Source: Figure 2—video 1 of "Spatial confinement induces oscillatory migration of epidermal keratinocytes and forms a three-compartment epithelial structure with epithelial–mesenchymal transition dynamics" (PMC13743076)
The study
The authors culture keratinocytes on membranes with pores of different sizes, narrower than the cells (typically 10–20 µm across), and ask whether and how non-cancerous epithelial cells behave in confined spaces.

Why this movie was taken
It is part of the basic live-imaging description, with no drug or gene knockout. The cells are HaCaT human keratinocytes stably expressing GFP-LifeAct (green), which labels F-actin. They were seeded on top of a coated membrane with 3.0 µm pores, and filming began after about 6 h of incubation. The confocal focus is set at the level of cell exit from the pores, just below the membrane. Single panel; the paper does not explain the grey background image. Frames are 5 min apart; the printed clock (hour:minute) runs from 00:00 to 09:35. Scale bar 20 µm.

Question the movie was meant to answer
At the level of the pore exits, what does the LifeAct signal do over several hours, at individual pores and across the field?

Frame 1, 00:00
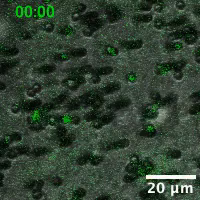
HaCaT keratinocytes sit on top of a membrane, out of focus, and what we see is the far end of its 3 µm pores, where any part of a cell that has pushed right through would appear. These cells come from a skin lineage that normally forms adherent sheets, held by cell-cell junctions and by integrins gripping the matrix. Their actin cortex and protrusions constantly assemble and turn over, and LifeAct reports where F-actin is concentrated. A cell 10–20 µm across can send a thin actin-rich process into such a pore fairly easily; bringing the nucleus through is much harder. The movie asks whether actin arrives at the exits, and whether it stays, withdraws or spreads beneath the membrane.

About 6 h after seeding, some cells have already reached this level. Roughly ten pores hold compact F-actin patches about 2–4 µm wide, matching the pore bore, so these are probably tips of protrusions rather than whole cells. Most other pores, the dark discs and elongated shapes (probably channels running obliquely), have little or no signal. The faint haze between pores is probably noise plus light from cells above. No actin has clearly spread beyond an exit, and one frame cannot show whether the tips are advancing or retracting.

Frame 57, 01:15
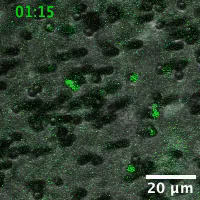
The keratinocytes are probing the pores in and out rather than moving steadily through them. At one isolated pore, F-actin drops to about a third within 5 minutes, returns weakly at 00:30–00:35, is absent from 00:40 to 00:55, and fills the bore again by 01:10. A pore nearby loses its patch by 00:15 and stays empty, while another to its right keeps its actin throughout. Because pores change independently, focus drift cannot explain this.

The likeliest cause is a protrusion that polymerizing actin pushes to the exit and that actomyosin contraction or actin disassembly then withdraws. LifeAct alone cannot exclude a tip that stays put while its F-actin dissolves and reassembles.

The number of occupied exits has not clearly risen; different pores are now active. Two of the brightest patches are elongated, about 5–6 µm long, so those protrusions may be starting to bulge past the rim, or they may occupy oblique or merged pores. No cell has visibly spread beneath the membrane.

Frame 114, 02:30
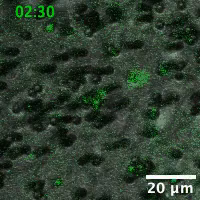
At one pore, a keratinocyte has pushed material well beyond the exit. The isolated pore described earlier is bright at 01:30, 01:50 and 02:10, dimming in between, still confined to the bore. By 02:20–02:25 its actin bulges past the rim to about 6–7 µm, and by 02:30 it covers about 9 µm, roughly three times the pore width, and is dimmer and more diffuse. Repeated probing thus preceded a burst of about 15 minutes. The cell has probably either spread a thin actin-rich sheet beneath the membrane or blown out a bleb, which unpolymerized LifeAct in the cytoplasm would fill; this frame cannot separate them, or show whether the nucleus followed.

At the large pore cluster farther below, a 4 µm patch widens to about 10 µm at 01:45, stays 8–11 µm long until 02:25 and shrinks to spots by 02:30. It stays over the cluster, so several tips filling merged pores would explain it as well as spreading.

In the crowded pores to the lower left of the burst, a compact patch peaks at 02:15 and then becomes broader and dimmer, perhaps a similar release or several tips. Of the two elongated patches, one is gone by 01:30 and the other only flickers in its pore, so neither led to exit.

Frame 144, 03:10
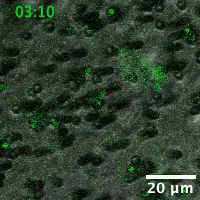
The keratinocyte that broke out at 02:30 is now spreading beneath the membrane. Its LifeAct area first stretches to about 15 µm along one axis by 02:40, then widens toward a neighbouring pore, reaching roughly 20 by 17 µm by 03:10. This favours a lamella over my alternative of a bleb: blebs usually retract within minutes, whereas this protrusion persists for 40 minutes, changes direction and stays thin enough for its pore of origin to show through. Actin polymerization at the edge, with new adhesions to the underside, probably drives it.

At 03:10 F-actin is densest beside that neighbouring pore, which already held actin at 02:30. The leading edge may be concentrating actin there, or a second protrusion may be emerging and meeting it; the two cannot be told apart. The area now rivals a whole cell, but without a nuclear marker the nucleus could still be above.

Elsewhere, pores keep flickering on and off. The crowded pores to the lower left have not spread, so the release I suggested there is not supported.

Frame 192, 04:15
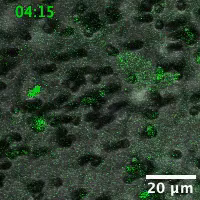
The keratinocyte beneath the membrane has shifted from rapid spreading to holding its ground. Its far margin stays put while the opposite side advances about 5 µm, reaching a previously empty pore by 03:35 and still near it at 04:15. The LifeAct area is now roughly 26 µm long, and persistence for over 100 minutes makes a bleb still less likely. Adhesions to the underside probably hold it in place. The cell has not moved away from its pore of origin, so part of it may remain above.

At 04:15 F-actin is densest in two spots, one beside the neighbouring pore noted at 03:10 and one at the newly reached pore. The cell may be gripping or probing these rims, or other protrusions may be emerging there.

No second cell has clearly spread. To the left, one of the brightest patches yet, about 6 µm long, appears within five minutes, between 04:10 and 04:15, over two adjoining pores that had briefly held actin at 02:50–02:55, a possible new exit. Below it, one pore of the crowded group lights at 03:20–03:25, 03:40–03:45 and 04:00–04:10 and empties in between, so probing continues in pulses of 5–10 minutes.

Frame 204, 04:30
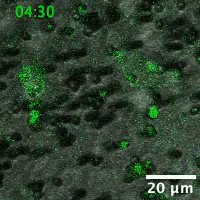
A second keratinocyte has now broken out beneath the membrane, confirming the possible exit flagged at 04:15. Its compact F-actin patch spreads to about 12 µm long by 04:20, at first mostly toward the crowded pores, then extends the opposite way. By 04:30 the broad part has advanced roughly 3-4 µm per 5 minutes and drawn in behind, leaving a narrow strand toward a dense actin spot. Sustained, directional advance favours a polymerization-driven lamella over a bleb, with probable actomyosin contraction at the rear. The strand may be a tail still anchored in a pore, or a separate protrusion: actin in the pore below faded by 04:25, just before the spot appeared. Whether the nucleus has come through is unknown.

The first cell still holds its position, but its F-actin now gathers into a tapered tip and local spots at its margin, suggesting remodelling rather than further spreading. Below it, two pores acquire compact patches between 04:25 and 04:30, so probing continues alongside exit.

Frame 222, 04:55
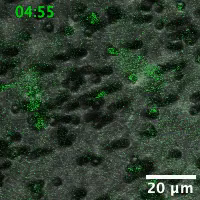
The second keratinocyte is extending and pulling back beneath the membrane rather than migrating away, so the sustained advance I described at 04:30 did not last. Its lamella fans out to about 20 µm by 04:40, touching the field's edge, then withdraws. By 04:55 the signal is narrower and dimmer, with a thin process reaching sideways out of view and F-actin concentrated near the crowded pores. Actin assembly probably drives the extension, and weak adhesion plus actomyosin contraction the return. The dense spot below stays at one pore throughout, more consistent with an anchor or separate protrusion there than a free trailing tail.

The first cell stays put but reshapes. An actin-rich line about 12 µm long appears along one margin at 04:50 and is gone by 04:55, possibly a brief contractile bundle. Its lobe leaves one pore as another margin extends, and by 04:50–04:55 actin forms a compact patch over its pore of origin, so that pore probably still links it to the part above or serves as an anchor.

The two compact patches below it shrink or vanish by 04:35, so those were probes, not exits.

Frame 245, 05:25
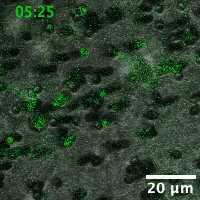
The second keratinocyte is now pulling most of its lamella back toward the crowded pores. Its sideways process is still out at 05:05 while F-actin condenses beside the pores, and from 05:15 only a small patch and a faint fringe remain in view beneath the membrane. The process ran to the field's edge, so a little of the cell may lie outside, but the loss near the pores is real. Emergence is therefore reversible even after a cell has spread about 20 µm, probably because adhesion to the underside is too weak to resist actomyosin contraction. Actin persists in the pore below and fills its bore, so that process did not withdraw with the lamella.

The first cell keeps its position but loses its lower lobe. F-actin gathers at its margin beside an elongated pore at 05:15–05:20, then extends about 10 µm along that pore by 05:25. A spot at the pore's far end is lit throughout from 05:00 to 05:20, so meeting another protrusion already in the pore is at least as likely as the cell reaching in from below.

Several other pores hold compact patches at 05:25, one about 7 µm long near the second cell. These are renewed probes, not yet exits.

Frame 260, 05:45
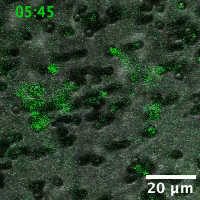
A third protrusion has now broken out beneath the membrane, from the 7 µm patch beside the second keratinocyte that I counted as a probe at 05:25. Its LifeAct area rounds up at 05:30, spreads to about 12–14 µm with lobes by 05:40, then dims and breaks into patches by 05:45, so its advance is already faltering. It could be a new cell or another arm of the second one.

The second keratinocyte re-emerges where it had withdrawn. Between 05:40 and 05:45 its signal expands to roughly 12 µm and meets the actin bulging from the pore below. Retraction therefore did not end its attempt; its part above the membrane probably still supplies protrusions through the same pores.

The first cell narrows into a band and dims, with F-actin concentrating at a pore at its tapered end. This suggests contraction toward that pore, perhaps as an anchor or a route back.

Farther down on that side, actin bulges about 7 µm past a pore rim from 05:40, a possible further exit. Several compact patches vanish as others appear, so probing continues.

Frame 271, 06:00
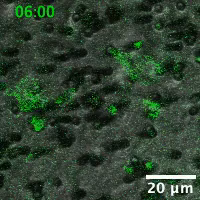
The second keratinocyte is regaining ground beneath the membrane while the third protrusion fails. The second cell's LifeAct area grows from about 12 to 16 µm across, advancing away from the crowded pores and sending a thin process outward. Its actin is still joined to that of the pore below at 05:50 but parts from it by 05:55, leaving a compact plug about 6 µm wide there. That supports a separate protrusion or anchor at this pore rather than a continuous cell body.

The third protrusion condenses at 05:50, then shrinks to a weak strip about 8 µm long by its pores. If it is an arm of the second cell, the cell may be favouring one arm over the other; LifeAct cannot show this.

The first cell dims until 05:50, then widens again into a wedge about 24 µm long, tapering to its pore. The contraction I described at 05:45 was therefore temporary, and that pore probably serves as an anchor.

The possible exit farther down dims and brightens without spreading, and other pores keep exchanging patches.

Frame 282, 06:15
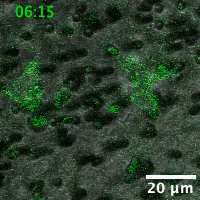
The possible exit below the first keratinocyte has now become a real one, and it meets that cell beneath the membrane. Its F-actin stretches toward the cell into a streak about 14 µm long by 06:05, broadens by 06:10 across a gap of only a few micrometres, and by 06:15 the two LifeAct areas form one continuous zone about 28 µm long. They may be two arms of one cell rejoining after passing through separate pores, or two cells making contact; without a membrane or junction marker, LifeAct cannot tell.

Just before this, the first cell's sheet thins and its actin gathers at three pore sites, one a rounded patch at its pore of origin. The sheet then refills within five minutes, consistent with pores serving as anchors or supply points.

The second keratinocyte sends a narrow finger away from its anchoring pore at 06:10, broadening by 06:15 and lengthening the cell to about 20 µm. The third protrusion rounds up again to about 7–8 µm, so calling it failing was premature. The compact patch above the first cell disappears, another transient probe.

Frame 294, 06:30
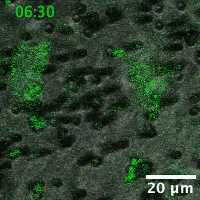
The second keratinocyte is making its strongest advance so far beneath the membrane. The finger it sent out at 06:10 becomes a broad lamella: its front moves about 5 µm by 06:20, another 2 µm by 06:25, then stalls, leaving the cell about 27 µm long and 14 µm wide. Its sideways tip is withdrawn by 06:20, so the cell is probably polarizing, with actin assembly concentrated in one front. F-actin stays dense near the crowded pores but weakens over the rearmost pore, perhaps because the rear is starting to contract.

The third protrusion narrows to a curved strand, then a spot at its pore, and is almost gone by 06:30, so its recovery at 06:15 was brief. The separate plug persists.

The first cell and the exit below remain one continuous zone, favouring a stable connection. It fills into a wedge by 06:25 as its side arm fades, then narrows, regaining actin at its tapered tip.

Farther below, F-actin condenses into a strip about 10 µm long beside a pore cluster, a possible new exit.

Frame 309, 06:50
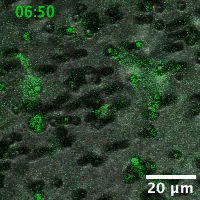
The second keratinocyte has lost its strongest advance, collapsing back toward its pores instead of migrating away. Its front gains about 3 µm by 06:35, then withdraws by 06:40, and the sheet shrinks quickly until by 06:50 only a body about 8 µm wide remains beside the crowded pores. A thin strand about 8 µm long still links it toward a pore near its former front, probably a retraction fibre held by a last adhesion. Contraction probably outpulled adhesion at the front; the rear held, so the polarization I suggested at 06:30 did not last. The separate plug stays bright.

The first cell keeps its ground, stretching into a dim, branched sheet between several pores. By 06:50 its F-actin stands out as spots over pore bores, supporting anchors there, though other protrusions could be arriving.

Actin at the lower cluster splits among its bores without spreading outward, so no exit is confirmed. Between the two cells, a patch broadens to about 7 µm, and fresh compact patches elsewhere show that probing continues.

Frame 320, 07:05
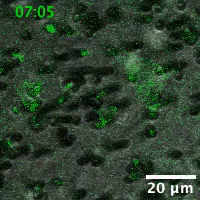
The second keratinocyte has lost its outlying strand and is re-expanding from its pores. The strand disappears by 06:55, but F-actin persists at the far pore through 07:05. That weakens my retraction-fibre reading, since the spot may be a separate protrusion that had briefly met the cell. The body dims and breaks up until 07:00, then spreads again to about 11 µm, with dense actin at the crowded pores. These pores probably keep supplying new protrusions from above. The neighbouring plug fades through the interval and is nearly gone at 07:05, so this long-lived site is not permanently anchored.

The first cell fills its branches into a broad sheet by 07:00, then withdraws its arm from one outlying pore by 07:05. It holds most of its ground, probably by exchanging one attachment for others.

Between the two cells, the broadened patch becomes a lobe about 8–9 µm across with actin concentrated along one margin, probably another small exit. Actin in the lower cluster fills and dims without spreading, and other probes keep turning over.

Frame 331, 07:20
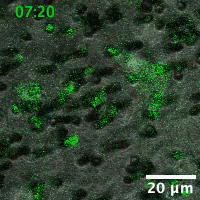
The first keratinocyte is redistributing itself between pores rather than moving off. Its sheet narrows at 07:10, then refills by 07:20 into a three-cornered shape about 32 µm long. One arm reaches a pore where F-actin has become dense, while actin also gathers at a side corner and the tapered lower end. Spreading between such sites fits tension held by attachments at the rims, though new protrusions arriving there would look similar.

The second cell rounds into a patch about 10 µm wide and its actin at the crowded pores weakens. The neighbouring plug brightens again by 07:20, so that site was paused, not abandoned. The lobe between the cells thins and dims, so the exit I suggested there is not advancing.

Two spots near the second cell broaden and nearly join by 07:15, possibly emerging together. Farther below, a bright patch appears at 07:15, about 5–6 µm wide and past its pore rim, another candidate exit. At two upper pores, actin fades by 07:15 and returns by 07:20, so probing still cycles within minutes.

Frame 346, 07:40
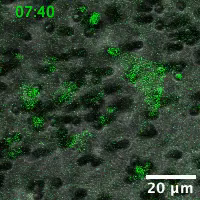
The candidate exit below the second keratinocyte has proved real, but it is already losing ground. Its compact F-actin patch opens into a lobe about 12 µm long by 07:25 and about 16 µm by 07:30, then dims and breaks up by 07:35. By 07:40 a thinner patch remains, densest at its pore rim. Fast spreading followed by fading near the pore suggests actin assembly outran adhesion to the underside, though a bleb is possible for something this brief. A second brief exit follows the same course above: a 6 µm patch at one pore at 07:25 spreads to about 9 µm by 07:35 and breaks up by 07:40.

The first cell holds its three-cornered shape. Its F-actin gathers into streaks toward the side and lower corners at 07:30, possibly tension-bearing bundles between rim attachments, then evens out. Actin at its upper pore weakens and returns as a compact plug by 07:40, so that attachment is renewed or a new tip has arrived.

The second cell contracts to about 8 µm wide with denser actin, and the plug persists. The two neighbouring spots merge into a dim patch about 9 µm across, while the lobe between the cells shrinks to spots. Probes clear from the two upper pores, as others light elsewhere.

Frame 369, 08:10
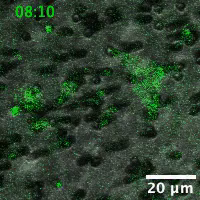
The exit below the second keratinocyte has now withdrawn completely. Its lobe re-expands to about 12 µm at 07:45 and again to about 11 µm at 07:55, shrinking in between, then condenses into a strip about 8–9 µm long at 08:00; by 08:05 it is almost gone, leaving only weak actin in the bore at 08:10. Repeated fading and regrowth over about 40 minutes makes the single bleb I allowed at 07:40 unlikely. Condensation just before loss suggests contraction, although LifeAct cannot exclude disassembly in place.

The first cell holds its territory but renews one arm. The arm toward its upper pore nearly disappears at 07:55 and is back by 08:00, while the lower tip keeps its attachment. Having several attachments probably lets this cell lose one without retracting.

The second cell extends briefly sideways at 08:00, then rounds up again to about 10 µm. Beside it, a pore that flickered weakly from 07:50 fills with dense F-actin at 08:10, and the plug broadens to about 8 µm, so local pushing continues. The merged patch persists without advancing. Elsewhere probes vanish within five minutes as others appear.

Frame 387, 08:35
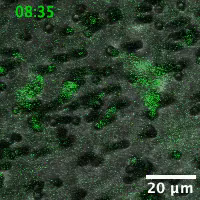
The first keratinocyte is loading and unloading F-actin within a territory it still holds. Its actin gathers across the middle and along one lower margin at 08:15, then evens out. By 08:30 it fills a wedge with a straight upper edge drawn toward the upper pore, as expected of a sheet under tension. By 08:35 that arm is thin and patchy, while F-actin is densest toward the lower tip, so the lower attachment again looks the more durable. Contraction or local actin disassembly could explain the thinning.

The second cell briefly joins the plug: a narrow neck links them at 08:20, when the two span about 20 µm, and is gone by 08:30. It dims toward 08:25, then brightens and extends obliquely to about 16 µm by 08:35, away from the plug, which narrows to about 5 µm. The dense spot beside it is largely gone by 08:15, so that push was brief. The merged patch stretches along its pores by 08:25, then condenses to about 7–8 µm without advancing.

Below the first cell, actin fills part of a pore cluster at 08:25–08:30 and nearly vanishes by 08:35: another probe, not an exit.

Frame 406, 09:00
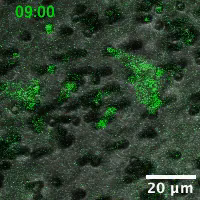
The first keratinocyte is rebuilding the arm it seemed to be losing and thickening its lower half. F-actin reappears at the upper pore by 08:40, stays there at varying strength, and by 09:00 fills a continuous taper, so the cell spans about 32 µm between its upper and lower pores. The lower half broadens from about 7 to 10 µm, with a blunt, actin-rich end by 08:55. Refilling along the same line suggests the arm had only thinned while its attachment survived, although a fresh tip in that pore could have rejoined it.

The second cell redirects its spreading. F-actin appears at a pore at the field's edge by 08:40, and the cell bridges the gap by 08:50, becoming at least 16 µm long. It may have grown to that rim or met a protrusion there. The plug dims by 09:00.

The merged patch still does not advance, and the strip between the two cells condenses into two spots. A previously empty upper pore fills at 09:00, while probes elsewhere light at 08:50 and fade within five minutes.

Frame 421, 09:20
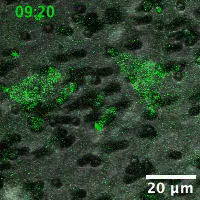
The second keratinocyte gains ground by linking up with actin at another pore. At 09:00 that pore holds only a compact F-actin patch, about 5 µm from the cell; by 09:05 a lobe surrounds it and is continuous with the cell. Such a fast bridge suggests a protrusion burst from that pore and met the cell, although the cell could have advanced to it. The sheet encircles the dark bore at 09:10 and spans about 31 µm to the field's edge, where it may continue out of view. By 09:20 the lobe has drawn in to a corner at the pore, while the main sheet fills to about 21 by 12 µm, so F-actin shifts back into the body without losing the new contact.

The first cell reverses the thickening I noted at 09:00: its upper half widens to about 18 µm while its lower half narrows to a tether ending in a dense spot at the lower pore. Both end attachments persist, probably holding it in place.

The plug brightens, and the merged patch lengthens along its pores. The upper pore filled at 09:00 empties, and a probe lower down lights only at 09:05.

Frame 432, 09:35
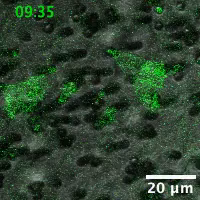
The second keratinocyte again changes its footing by joining actin at a pore. A dense F-actin patch about 4 µm wide lights a pore below its sheet by 09:25, the one that filled briefly at 08:10, and is still marked off from the sheet; by 09:30 the two are continuous, and at 09:35 the sheet ends in a corner there. Meanwhile its lobe nearest the first cell withdraws to a small spot. Actin appearing as a distinct patch first supports a protrusion emerging there and meeting the cell, though both could belong to one cell. The plug shrinks to a spot by 09:25.

The first cell fills its lower tether into a broad, blunt end by 09:30. From 09:25 the lower bore is largely dark although the cell still touches its rim, so that attachment may lie on the rim rather than inside.

A probe near the field's edge lasts only through 09:25. Over nine hours, then, most pores show transient probing, while a few emerged areas persist by remodelling around pores; nuclear passage remains unproven.

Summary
HaCaT keratinocytes on the membrane push actin-rich protrusions through pores much narrower than themselves. Actin assembly probably drives extension, while actomyosin contraction or disassembly withdraws it. At 00:00 about ten exits hold F-actin patches; until 02:15 these mostly come and go within minutes, confined to the pore bores or pore clusters. Between 02:20 and 02:30 one keratinocyte breaks out, spreading to about 20 µm by 03:10 and 26 µm by 04:15. It persists to 09:35, reshaping between pores and joining another emerging protrusion at 06:15. A second breaks out at 04:15–04:30, withdraws by 05:15, returns at 05:45, reaches about 30 µm at 06:35, collapses by 06:50 and spreads again from 08:45, to about 31 µm at 09:10; it sometimes touches the field's edge, so its size is then a minimum. One smaller exit appears at 07:15–07:30 and is gone by 08:10, whereas other small patches last for hours without spreading. Adhesion to the underside and rims probably decides which areas persist. Without nuclear or membrane markers, "first" and "second" cell are working labels, and whole-cell passage is unproven.

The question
At most individual pores, LifeAct appears as a compact patch that usually fades within five to ten minutes and often returns (00:00–02:15, and throughout). At a few, it bursts past the rim into a sheet that spreads, retracts and re-forms. Across the field, pores act independently and share no clear rhythm. Compact patches occupy about 8–12 exits in every hour, with no steady rise; the main change is the growth of two large areas beneath the membrane, from none at the start to nearly 600 µm² together in the last half hour (compare 00:00 with 04:30, 06:15 and 09:35). The movie answers this clearly for F-actin at the exit plane. It answers only partly whether cells migrate through: it shows no nuclei, no view above the membrane and no cell clearly leaving its pores.

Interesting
1. Large protrusions retract, then regrow at the same pores (04:40–05:45, 06:35–07:05). The part of the cell above may keep supplying them while underside adhesion limits persistence. Reversibility is clear; the cause is a guess. Test: image a nuclear and a paxillin marker in z-stacks, with varied underside coating or myosin II inhibition.

2. F-actin sometimes lights a pore shortly before a nearby sheet joins it (06:05–06:15, 09:00–09:05, 09:25–09:30). One cell may be using several pores, or neighbours may be making contact. Contacts can also be brief, as with the second cell and its neighbouring plug (05:45–05:50, 08:20). Confidence is moderate for the sequence, low for cell identity. Test: mosaic two-colour membrane labelling with an E-cadherin reporter.

3. Sheet corners and dense F-actin repeatedly sit at pore rims, for example the first cell's upper and lower ends (07:40, 09:00). Rims may serve as anchors, or these may be fresh tips arriving. Confidence is moderate for the association. Test: compare positions with randomized pore maps, image adhesion proteins and laser-cut the arms to detect tension.

